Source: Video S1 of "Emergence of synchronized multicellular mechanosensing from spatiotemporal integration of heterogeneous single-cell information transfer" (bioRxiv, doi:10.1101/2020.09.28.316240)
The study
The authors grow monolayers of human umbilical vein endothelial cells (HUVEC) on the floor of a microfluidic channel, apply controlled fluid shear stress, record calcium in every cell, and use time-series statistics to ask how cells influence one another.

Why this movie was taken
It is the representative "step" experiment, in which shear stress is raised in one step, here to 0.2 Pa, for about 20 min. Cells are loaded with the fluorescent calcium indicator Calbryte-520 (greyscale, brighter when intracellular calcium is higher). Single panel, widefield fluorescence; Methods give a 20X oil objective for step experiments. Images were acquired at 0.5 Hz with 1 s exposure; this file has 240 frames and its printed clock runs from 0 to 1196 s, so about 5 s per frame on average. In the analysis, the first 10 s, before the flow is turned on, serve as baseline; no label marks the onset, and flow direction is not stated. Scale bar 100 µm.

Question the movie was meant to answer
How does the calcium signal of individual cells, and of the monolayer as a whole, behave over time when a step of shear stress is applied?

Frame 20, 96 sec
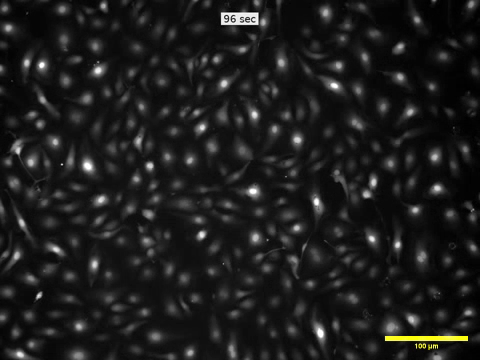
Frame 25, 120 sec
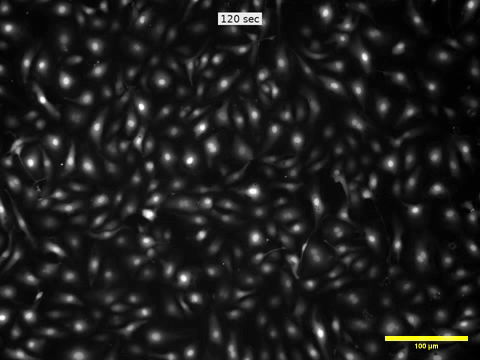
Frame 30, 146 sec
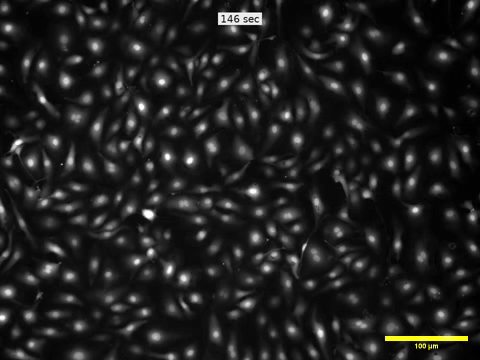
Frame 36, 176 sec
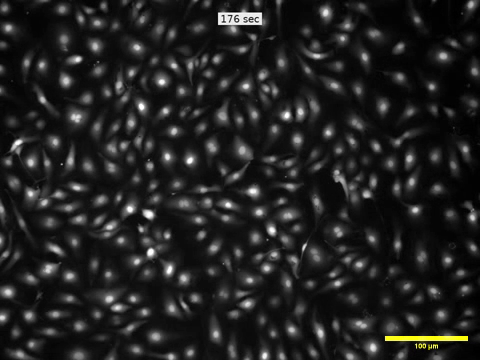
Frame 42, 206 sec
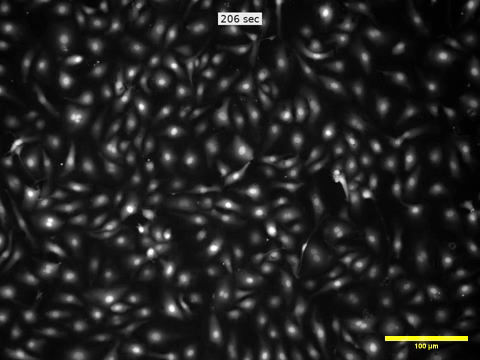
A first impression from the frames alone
The second round of calcium transients seems to repeat the order of the first, as if each cell refires after its own refractory delay. Seen in the sampled frames: a small cell in the cluster and a cell below it are bright near 120-136 s and again near 346-376 s. Another cluster-edge cell is bright near 136 s and again near 376-406 s. The small rounded cell is bright near 160 s and again near 440 s. A small cell on the cluster's right is bright near 200 s and again near 440 s. Outside the cluster, the elongated upper-left cell fires near 120 s and again near 320-346 s. The two-centred left-edge cell first fires near 190 s and is bright again only near 546 s. Early first responders therefore tend to be early repeaters, with gaps of roughly 200-350 s. Inference: the late transients may be timed by store refilling or receptor recovery, not by fresh random stimulation. The quiet point near 290 s would then be a shared refractory trough, and the later calm partly dephasing as well as adaptation. I picked these cells by eye and the sampling is about 30 s. The first responder is a visible exception, with no clear repeat.

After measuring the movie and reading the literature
Vessel-lining cells refire in roughly their original order
In one recording of human vessel-lining cells after a step up in flow, about half of the cells gave a second, weaker calcium pulse roughly five minutes after the first, and cells that answered early tended to answer early again, largely regardless of what their neighbours did.

A step of flow makes nearly every endothelial cell in this field raise its calcium within about two minutes. The first reader noticed that the weaker second round seemed to repeat the order of the first. Measured over the whole field, it does, in one recording; no second step movie exists to repeat it, and nothing here tests the cause.

The grey scale is re-stretched over time, so I normalised to static debris. Of 285 cells with a first transient, 158 had a clear second one, on average 297 s later; one was dropped as a shoulder, and of the other 157 none refired before 184 s. First and second onsets correlate at 0.60 (95% CI 0.49-0.69), and 117 of 157 cells stay in the same early or late half while 40 do not. Splicing one cell's first response to another's later trace abolishes the correlation, so detector and display do not create it.

Any waiting time carries some order forward. Shuffling waits among cells gives 0.39 with an upper limit of 0.51, below the 0.60 seen. Across 16 combinations of threshold and onset definition, 15 exceed that limit, although with a 20% rise definition the margin is slight, and all give slopes above 1. Slower cells therefore wait longer. Neighbours matter little: exchanging second onsets within 60 pixels removes the correlation, with only small neighbour terms left.

My reading, at about 60%, is a damped oscillation with partly cell-specific tempo. Against it, successive intervals in the same cells are not significantly correlated, so a plain refractory delay keeps about 25%. In the cyclic movie 265 selected, strongly active cells do have cell-specific intervals beyond a windowed null, but they are a minority of the field.

Other parts of the reader's account change. Store refilling or receptor recovery is untested; first amplitude and longer recovery do not predict what a simple refill should. The pause near 290 s is real but follows from near-synchronous first firing. The late calm is mainly damping within cells, not dephasing.

The paper plots the step only as population mean and spread; its Granger, synchronization and stationarity figures opened do not compare onsets. It reports no memory of activation time between imposed cycles, a different test with a contrasting conclusion. Cell-specific latency, frequency and damping are known in HeLa, while HEK spikes were described as in no particular order. What is left as new is the first-versus-second order within one shear step. The decisive next test is the same count in the authors' other step recordings.

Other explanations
1) Plain refractory delay unrelated to latency (about 25% as the whole story). For: gap floor 184 s, CV 0.19; gives rho 0.39 by itself; uncorrelated successive intervals. Against: observed excess, slope above 1. 2) Store refilling or receptor recovery as timer: untested; it is a mechanism for either reading. A simple refill is not favoured: first amplitude does not predict the gap (rho -0.03), width weakly (0.19), and longer gaps do not give larger second transients (-0.16). 3) Stable cell-specific stimulus strength or receptor number setting both latency and interval: not separable from cell tempo; area and density do not predict second onset (-0.13, 0.01). 4) Position, flow arrival or neighbour wave (about 8%): there is a weak neighbour similarity in first onset (rho 0.25, p 0.002) and small neighbour terms (t 2.3, -2.7), but the local-swap null removes the effect. 5) Shared second stimulus (<3%): predicts no order. 6) Display or detector artefact (<4%): gain is common to all cells, splice control is zero.

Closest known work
Nearest: PMC3903530 (opened), HeLa with histamine: cell-specific sustained or damped oscillations and frequencies, reproducible on restimulation; its introduction says individual cells have reproducible latency and frequency (fingerprints). Same: cell-specific timing and damping. Left as new: in a sheared HUVEC monolayer, within a single step, first onset predicts second onset, with slope above 1 and little neighbour effect. Others opened: PMC10754692, store-depletion model and HEK data with intervals that lengthen; here the first peak-to-peak gap (266-280 s) is longer than the second (206-230 s). PMC5646906, HEK step carbachol, sequences 'follow no particular order'. PMC5157078, flow-evoked oscillatory endothelial calcium with latency histograms; the passages read do not link latency to the next spike. PMC9506623, islet first responders partly keep their role on restimulation, spatially organised. PMC5226819, model with sensitivity-ranked cells. Abstract only: PMC4836367, PMC4873241, PMC9729216. Hepatocyte latency-frequency work is a lead from memory, not checked.

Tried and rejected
Late calm as dephasing: not supported as main cause; median within-cell SD falls from 0.105 (300-450 s) to 0.018 (900-1050 s), so single cells go quiet. Shared refractory trough: the pause is real (0 onsets at 220-280 s, 2 at 280-300 s), but follows from near-synchronous first firing plus the floor; trough time tracks first onset only weakly (0.33). Early cells more likely to repeat at all: no (0.50, 0.61, 0.60, 0.49 by quartile). Third round: second-to-third peak 0.55-0.60, first-to-third 0.28-0.34, interval-to-interval not significant. S2 strong cells locked to the 2-minute cycle: not seen (resultant 0.08 or less at 120-125 s), although the paper's Fig 3B mean follows the cycle, so these cells are not representative. Raw-grey and population-median correlations (0.72-0.84, 0.75-0.78) not used because those normalisations may bias upward.

